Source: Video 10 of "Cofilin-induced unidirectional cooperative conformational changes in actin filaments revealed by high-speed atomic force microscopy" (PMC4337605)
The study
The authors use high-speed atomic force microscopy (HS-AFM) to film purified actin filaments lying on a positively charged lipid bilayer on mica, and examine how the actin-binding protein cofilin affects them. There are no cells.

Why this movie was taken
Most experiments used His-tagged cofilin; here the His-tag was removed, to check the protein's behaviour without it and to give a more general view. Rabbit skeletal muscle actin and human cofilin 1 are in F buffer (pH 6.8) with 1 mM ATP and 75 nM cofilin (150 nM in sequence 3). Seven sequences from different filaments and experiments are joined one after another; a printed number identifies the sequence. There is no fluorescent label: the image shows surface height (Z-scale 0–12 nm). Authors' arrowheads: white, cofilin clusters; red, blue and green classify sites of interest as inside a cluster, in the bare half helix next to one, or in bare filament farther away. The imaging rate is not stated for this movie.

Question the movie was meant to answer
What happens to actin filaments over time with untagged cofilin, and where along them relative to bound cofilin?

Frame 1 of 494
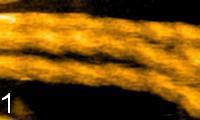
Purified actin filaments lie side by side on a positively charged bilayer, which holds these negatively charged polymers down while leaving their upper faces open to cofilin. Each filament is two strands of actin subunits wound around each other. The strands cross about every 36 nm in bare actin, so surface height should rise and fall once per half helix. The oblique high and low patches along these filaments fit that twist.

From other work, cofilin binds between neighbouring subunits of a strand, prefers ADP-actin, and binds cooperatively because each bound molecule favours binding next to it. The resulting clusters are overtwisted, with shorter half helices, and stand taller than bare actin. Severing is often placed at or near the boundary between decorated and bare actin, where twist and stiffness change abruptly. This experiment asks where filaments fail when cofilin carries no His-tag, here at 75 nM.

In this first sequence, several filaments run in close contact, with a narrow gap separating the lowest from its neighbours, and they look continuous, with no clear break. One taller patch on the upper filaments could be an early cofilin cluster, but filament overlap or adsorbed protein could also raise the height, so a single frame cannot establish that cofilin is bound.

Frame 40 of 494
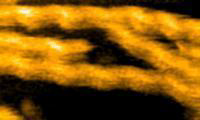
The middle filament has severed, and the break lies just beside its cofilin clusters rather than within them. The authors mark two taller peaks on this filament as clusters, which supports the early-cluster reading, and class the site beside them as bare half helix. The filament first stays continuous, then shifts away from the lowest filament near that site, thins to a narrow bridge and parts. The side bearing the tall peaks now ends freely, while the other side lies against the upper filament.

Because the tall peaks persist near the new end, cofilin probably stays bound through the break. A likely cause is that overtwisted, decorated actin strains the contacts in the bare stretch beside it, where the lattice must return to its normal twist. Bending as the filaments move apart, or force from the AFM tip, could have helped. The neighbouring filaments remain continuous here, arguing against wholesale scraping. One break cannot establish a preferred site.

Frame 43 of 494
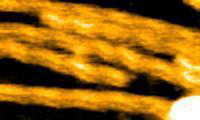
The movie has cut to a different group of filaments, so the changed arrangement is not a continuation of the severing just described. Two filaments here already have free ends when the sequence opens. Those ends persist, and nothing shows whether cofilin severed them or whether they are simply natural filament ends. No new break forms, and the filaments mostly shift together, as expected from stage drift.

Cofilin may be starting to bind. The filaments begin fairly uniform in height, with one faint rise on an upper filament. Short taller peaks then stand out near the free end of that upper filament, near the end of a lower one, and farther along the bundle. Peaks on separate filaments would fit small clusters nucleating at scattered sites, but most have appeared in only one scan, so they need to persist and grow to confirm this. The very tall, rounded mass now at the edge is probably an aggregate or adsorbed debris, far too large for a cluster, and could raise the nearby heights.

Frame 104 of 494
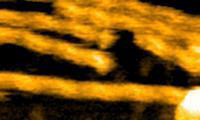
A second filament has severed, again in bare actin next to a cofilin cluster. The authors mark a persistent taller stretch as the cluster and the site beside it as the adjacent bare half helix. There the middle filament first stays continuous, then thins to a narrow bridge and parts. The cluster remains next to one new end, while the opposite end bends toward the filament below. The pattern of the first break now repeats, consistent with strain concentrating where the overtwisted lattice meets bare actin. Filament polarity is not visible, so the side of the break cannot be assigned to the pointed or barbed direction.

Earlier, the lower filament abruptly lost its terminal stretch, back to near a tall peak, and then held its length. That fits a short piece breaking off beside a probable cluster better than steady depolymerization, although the loss itself was not resolved. Loss of this neighbour may have removed lateral support from the middle filament, and tip force could contribute, but the lowest filament remains intact.

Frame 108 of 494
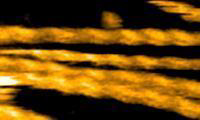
The movie has moved to new filaments, so this is not a continuation of the break just described. No new number is printed, so these filaments still belong to sequence one, at 75 nM cofilin. Over these few scans no filament severs. The actin runs continuously through the field, and the two upper filaments show the half-helical rise and fall especially clearly, so the lattice is intact at the start.

Taller crests recur on the second filament and on the lowest strand of the bundle beneath it. They could be small cofilin clusters, but they are only modestly higher than neighbouring crests and do not clearly spread. The very tall mass at the bundle's edge is probably an aggregate.

The second filament partly peels away from the bundle as a gap opens between them, without breaking. Loose attachment to the bilayer probably allows this, and the shared shift of all the filaments is movement of the scanned field.

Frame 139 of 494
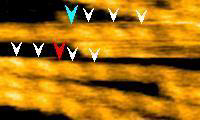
Cofilin has probably settled into stable clusters on two filaments, but neither has severed. The authors now mark several crests on the second filament as clusters, supporting the earlier tentative reading, and others on the uppermost long filament. These crests recur from scan to scan without clearly spreading, and any shortening of the half helices is too subtle to judge by eye.

The two sites of interest differ. On the uppermost filament the site is bare actin just beside the clusters, as in the earlier breaks. On the second filament it lies inside a cluster, with marked cofilin on both sides. Both stretches remain continuous, so being decorated or near decoration does not make a filament fail at once.

A filament end seen near the uppermost filament disappears from view, then a longer stretch lies alongside that filament. Its abrupt arrival and streaked outline suggest a loosely held filament sliding in rather than polymerization. Its contact could add lateral force near the marked sites. The free end by the lower bundle keeps its place, with no sign of depolymerization.

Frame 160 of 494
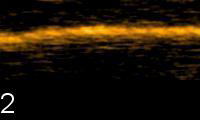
Two neighbouring filaments have severed, at or close to the sites the authors marked. The uppermost broke in bare actin beside its clusters, repeating the earlier pattern. The second parted at a site classed as inside a cluster, so decorated actin can fail too, perhaps where cofilin binding is discontinuous.

Both gaps appeared almost together. The second filament had marked cofilin on both sides of its break; one of those two pieces left the surface, as did the loose filament lying between the two breaks. That coincidence suggests a shared mechanical push, from the sliding filament or the tip, on lattices probably weakened by cofilin. The new ends of the two pieces that stay, both still bearing cofilin, then hold their lengths, arguing against rapid depolymerization. The opposite piece of the uppermost filament swings toward the bundle, its end streaked, so it is poorly anchored.

The movie then cuts to a single continuous filament labelled 2, so every break so far belongs to sequence one, at 75 nM cofilin.

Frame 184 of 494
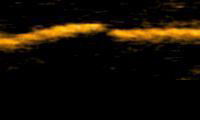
This lone filament has severed inside its cofilin cluster, so decorated actin can fail without a sliding neighbour pressing on it. The authors mark three cofilin-bearing peaks and class the site among them as within a cluster. The filament stays continuous at first while one arm gradually bows. A kink and thinning then appear between the second and third peaks, which move apart, and the filament parts there, leaving two marked peaks on one piece and one on the other.

Other work shows that cofilin makes actin more flexible, so bending may have concentrated at this stretch. A gap in cofilin occupancy between the peaks, too small to resolve here, could also have made a weak junction, and tip force remains possible.

The two-peak piece looks thin and streaked at the break, then regains its full outline, which fits brief movement of a loose end rather than subunit loss. Both ends then stay close together, with no clear depolymerization so far.

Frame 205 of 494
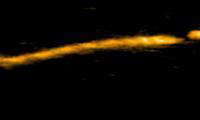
The severed filament stays in two pieces, and cofilin probably remains bound beside the break. The taller crests on the longer visible piece persist just behind its new end and finish as two distinct peaks. They stand out more than before, but this could be further cofilin binding or simply sharper imaging of a steadier filament, so cluster growth is not established.

The lattice does not visibly depolymerize from either new end. The gap between the pieces varies slightly but does not steadily widen. The longer piece exposes more of its length while its partner leaves the field because both shift together through drift, not because one grows and the other shrinks.

The partner's end alternates between blunt and tapered, and the longer piece bends less sharply near its end by the close, as expected of loosely held ends relaxing or moving under the tip. The ends do not rejoin, although they remain close, perhaps because they are held out of register on the bilayer.

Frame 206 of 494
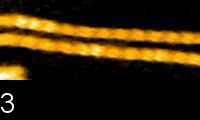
The movie has cut to sequence three, now clearly numbered, so these two intact filaments are in 150 nM cofilin and are not a continuation of the broken one. Cofilin has probably already formed a cluster on the upper filament, where three tall crests stand next to each other and the rest of the filament shows regular, lower half-helical crests. The first two tall crests are also closer together than the bare ones, by roughly a fifth to a quarter. That fits the overtwisted half helix of decorated actin, about a quarter shorter than bare in other work (PMC11296705), and is stronger evidence for cofilin than height alone.

The lower filament has one taller crest with a close neighbour, and a fainter rise farther along, which could be smaller clusters. One scan cannot show whether they persist.

Neither filament is thinned or kinked beside its tall crests, so any strain at these boundaries has not yet broken the lattice. The much taller mass nearby is probably an aggregate.

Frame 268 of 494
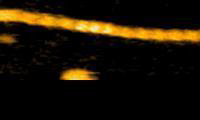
The lower filament has severed in bare actin beside a cofilin cluster, the same pattern as most earlier breaks. The authors mark two tall crests at each of its two rises, confirming that even the fainter one carried cofilin, and class the site beside that fainter cluster as the adjacent bare half helix. The filament parts there with one marked crest just behind the new end, so cofilin probably stays bound. This piece then leaves the field through drift.

The opposite arm swings away, streaked and poorly anchored, and reaches toward the aggregate. Its outer stretch is lost between two scans, leaving a streaked fragment by the aggregate for a moment, which fits detachment or a further break. The remaining arm holds its length for several scans. Its end then retreats scan by scan, by about four crest spacings over nine or ten scans, to a faint stub, while the upper filament and the aggregate keep their places. Rapid loss of actin from the end, as subunits or short pieces, fits this gradual retreat, though sliding out of the field or tip force could contribute.

The upper filament bends but stays intact. Its three tall crests persist, confirming a stable cluster, and the third now sits closer to the second, perhaps because cofilin has begun to overtwist that half helix too. A boundary therefore does not guarantee prompt severing, even at 150 nM.

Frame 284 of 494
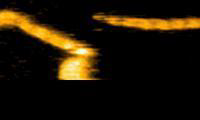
The upper filament has now severed too, but within its cofilin cluster rather than at the boundary with bare actin. The authors mark all three tall crests as cofilin-bearing and class the site, between the first and second, as inside the cluster. The lattice is continuous there until one arm abruptly appears thin and streaked, then swings away as a separate piece. Two marked crests go with the piece that stays put, while cofilin probably remains on the other arm's end, where one or two tall peaks are marked.

As with the lone filament, a local gap in occupancy or concentrated bending could have weakened this junction, and this filament was already bowed before it failed. Tip force remains possible.

The swinging arm ends against the aggregate, so some of its terminal height may be contact rather than cofilin. The other end alternates between blunt and thin without clearly retreating, which suggests a loose end rather than depolymerization.

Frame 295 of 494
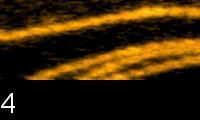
The severed filament's two pieces now differ in how firmly they are held. The cluster-bearing arm comes off the aggregate, blurs into streaks as its free end is swept about, and ends up turned steeply at the field edge, so the aggregate had not trapped it. A very tall patch near its end could be cofilin, but folding or overlap fits just as well. The opposite piece swings aside briefly, then returns to its line, its end alternately blunt and forked. A tall terminal crest reappears and is then lost, and the end finishes slightly farther back relative to the stationary aggregate. A few subunits, with or without cofilin, may have come off, but a loose end could look the same; sustained depolymerization is not seen.

The movie then cuts to sequence four, back at 75 nM. One separate filament and a close-packed group bend gently and are continuous across the visible field. Their modest height variations do not yet distinguish cofilin clusters from normal half-helical crests.

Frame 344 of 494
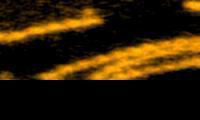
The separate filament has severed inside its cofilin cluster, a further case of decorated actin failing. The authors mark three cofilin-bearing crests near where this filament bends, and class the site between the second and third as within the cluster. The lattice is continuous there, then a narrow gap opens at that place. Bending of locally more flexible actin, or a gap in cofilin occupancy too small to resolve, probably contributed. The close-packed bundle stays intact, so the tip was not scraping everything away.

The longer visible piece first holds its new end, then shortens progressively, by roughly three crest spacings over about a dozen scans and past the positions of both marked crests on its side, before it stops. The crests farther back on the same piece keep their positions to within a small fraction of a spacing, and the bundle barely moves, so sliding and drift do not explain the retreat. Loss of actin from the end fits best, either subunit by subunit or as a run of short fragments, and it appears to take cofilin-bearing actin with it. The small lump that finally lies beside the end could be a folded tip or a fragment. The partner's end also draws back, less far, and looks thicker.

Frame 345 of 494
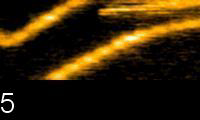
The movie has cut to sequence five, back at 75 nM cofilin, so these filaments do not continue the shortening just described. Cofilin may already have formed a small cluster on the long lower filament, where one crest stands well above the rest. That crest and its nearest neighbour also look somewhat closer together than the regular, lower crests farther along the same arm, as expected if cofilin has begun to overtwist this stretch. The difference is small, though, and one scan cannot show whether it persists. A single tall crest on the sharply bent filament beside it is weaker evidence, because its neighbouring crests are indistinct.

Both of these filaments are continuous across the visible field, with no thinning beside their tall crests. Above the lower filament, another filament already has a free end, drawn out along the scan direction as if loosely held. Whether cofilin made that end cannot be known.

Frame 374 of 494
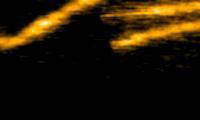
The long lower filament has severed in bare actin away from its cofilin cluster, the first break here that the authors class this way. They mark three neighbouring crests as cofilin-bearing, supporting the earlier cluster reading. The lattice stays continuous at the marked site, roughly one to two half helices beyond the cluster, then parts there. So a break need not fall within or right beside visible cofilin. Isolated cofilin molecules too few to resolve, twist strain carried into bare actin, or tip force could each explain it.

The outer piece is streaked as it parts, mostly vanishes and then is gone, which fits a poorly held piece swinging away or detaching. The cluster-bearing piece then shortens by about one half helix, up to the nearest marked crest, while its neighbours barely move. Bare actin was probably lost from that end, though sliding could contribute. The piece's tallest crest also fades by the close, so cofilin may have come off, or the loose end may be imaging poorly. The sharply bent filament stays intact.

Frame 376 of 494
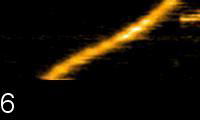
The last scan of sequence five weakens my earlier reading of subunit loss. The severed piece again reaches farther toward the break relative to its neighbours, as a thin, tapered tip. New actin is unlikely to have assembled so fast, so at least part of the apparent shortening was probably a loose end sliding or imaging poorly. The sharply bent filament keeps its tall crest and stays intact.

The movie then cuts to sequence six, back at 75 nM cofilin. One filament runs continuously across the visible field and has probably already gained a cofilin cluster: three tall crests stand in a row, clearly closer together than the fainter, lower crests on the longer arm. Greater height plus shortened spacing fits overtwisted, decorated actin, although one scan cannot show that it persists. Neither boundary with bare actin is thinned or kinked. A nearby filament already ends freely at the field edge, for unknown reasons.

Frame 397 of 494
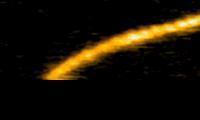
The filament stays continuous but bends sharply through its probable cofilin cluster. The tall crests persist from scan to scan, strengthening the case for stable bound cofilin, without clear spreading. Then, abruptly, the arm beyond them swings over while the opposite arm keeps its position at the field edge, so this is a real bend rather than drift. In other work cofilin makes actin more flexible, so the decorated stretch probably takes up much of the curvature, though the bare arm also bows. The lattice neither thins nor parts, so cofilin plus bending does not sever it at once.

Weak anchoring probably let the arm move, pushed by the tip or thermal motion. The streaked free end beside it flickers, then is gone as the arm sweeps through its place. My earlier reading of a separate filament is uncertain, because it could have been a loose outer part of this one. The swing exposes another pair of tall crests near the field edge, possibly a second cluster.

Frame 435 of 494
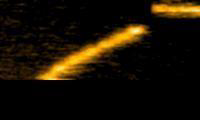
The filament has severed in bare actin between two cofilin clusters, right beside the one at the bend. The authors mark a tall crest at the bend and the pair of crests near the field edge, confirming the suspected second cluster, and class the site beside the single crest as the adjacent bare half helix. Because they mark only one crest at the bend, the decorated stretch there is probably shorter than I suggested.

The lattice fails in steps: a small kink appears, the site thins, the two arms step out of line, and then a clear gap opens. The inner arm straightens as this happens, which suggests that bending loaded the weak boundary and the break released it. The tip may have helped.

The tall crest persists right at the new end, so cofilin probably stays bound. The outer piece turns and moves away, weakly anchored. Neither end clearly retreats, so rapid depolymerization is not seen.

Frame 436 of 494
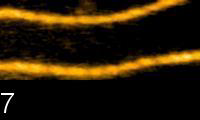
The movie has cut to sequence seven, the last, back at 75 nM cofilin, so these two intact filaments are not products of the break just described. Cofilin may have begun to bind the lower filament, where one short stretch on its rising arm stands above the otherwise modest half-helical crests. That stretch is only slightly taller, and its crests are too blurred to show the shorter spacing expected of overtwisted actin, so a small cluster is possible but unproven from one scan. The upper filament is more even in height and looks mostly bare, though scattered cofilin molecules could go undetected.

Both filaments curve gently in much the same way without kinking or thinning, so bending this mild has not opened the lattice. They lie well apart, so if either breaks in the middle of the field, contact with the other would be an unlikely cause.

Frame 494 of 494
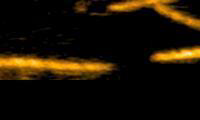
The lower filament has severed in bare actin away from visible clusters, the second break here that the authors class this way. They mark two cofilin-bearing crests on its rising arm, confirming the suspected cluster, and three more on the opposite arm, which I had missed. The lattice parts between these clusters without touching a neighbour, and the arms step out of line. Twist strain from either cluster, unresolved cofilin or tip force could have contributed.

The ends then differ. The one on the rising arm holds its place. The other shortens progressively, by about two crest spacings over some seventeen scans with a pause partway, then hardly moves. The cluster crests on this shrinking arm keep their positions, which excludes drift and sliding, so actin is being lost from the end, as subunits or very short pieces. In other work ADF, a close relative of cofilin, speeds depolymerization from both ends (PMC5505869). The loss stops several half helices short of the marked cluster, so it ran through bare actin. Opposite polarity of the two ends could explain why only one retreats, but polarity is not visible.

Finally, the upper filament's long arc abruptly vanishes, leaving bent, overlapping pieces, so it probably broke or detached. Across the movie, untagged cofilin is accompanied by severing mostly within or beside clusters, but not exclusively there.

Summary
Actin's two strands wind into a helix, and cofilin binds between subunits cooperatively. In other work, bound cofilin overtwists and softens the filament, straining its junctions with bare actin. Here, continuous filaments carried tall crests, some spaced roughly a quarter closer than bare ones (frames 206 and 376), that persisted as probable cofilin clusters without clearly spreading.

Eleven marked breaks followed. They lay in bare actin beside clusters by frames 40, 104, 160, 268 and 435, inside clusters by 160, 184, 284 and 344, and in more distant bare actin by 374 and 494. Several sites thinned or kinked before parting, and cofilin usually seemed to stay near the new ends. Loose arms then swung, slid or left the surface. Many new ends held their length, but three shortened progressively over about nine to seventeen scans (254–263, 328–340 and 455–472), by roughly two to four half helices. The times are frame numbers because the scan rate is unknown, and the seven sequences are separate experiments, not one time course; sequence one alone covers three fields (1–159).

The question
The movie answers this partly. Filaments in untagged cofilin form clusters and sever, so neither event needs the His-tag. Of the eleven marked breaks, five are in the adjacent bare half helix, four inside a cluster (160, 184, 284, 344) and two farther away (374, 494). Severing therefore occurs mostly at or near clusters, but not only at their boundaries.

The sequences were selected, so these counts are not rates. The classes are the authors', and single cofilin molecules may be unresolved. This movie has no cofilin-free control. In the authors' companion Video 11, the cofilin-free sequence shows filaments pushed about over roughly 120 scans with no visible severing and a free filament keeping about its length, which supports a role for cofilin. Tip force on cofilin-weakened sites still cannot be separated, and one 150 nM sequence cannot show dose dependence.

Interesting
1. Decorated actin parted between tall crests (184, 284, 344). Hidden gaps in occupancy could create boundaries within apparent clusters. Confidence is moderate for the location, low for the cause. Saturating cofilin should reduce such breaks if gaps matter; higher-resolution HS-AFM could look for them.

2. Mechanical load may choose when a strained site fails. Two neighbours broke almost together (160), and a bent arm straightened as its filament parted (397–435), yet other bent filaments survived. Confidence is moderate that load contributes, low on its source. Tip force, anchoring and imposed curvature could be varied, with and without cofilin.

3. Severing can be followed by loss of actin from one new end more than the other. In sequence seven one end retreated about two half helices in small steps while its partner held (455–472); in sequence four one end lost about three, its partner less. Crests behind the shrinking ends kept their places, so this was not sliding. Other work finds that ADF, a cofilin relative, speeds loss from both filament ends (PMC5505869), so polarity or the local state of the end may set the difference. Confidence is good for the shortening in these two sequences, low for its cause; in sequence five an end that seemed to shorten by 374 reached forward again at 375. Polarity-marked filaments and a known scan rate, with TIRF as a tip-free check, could test this.

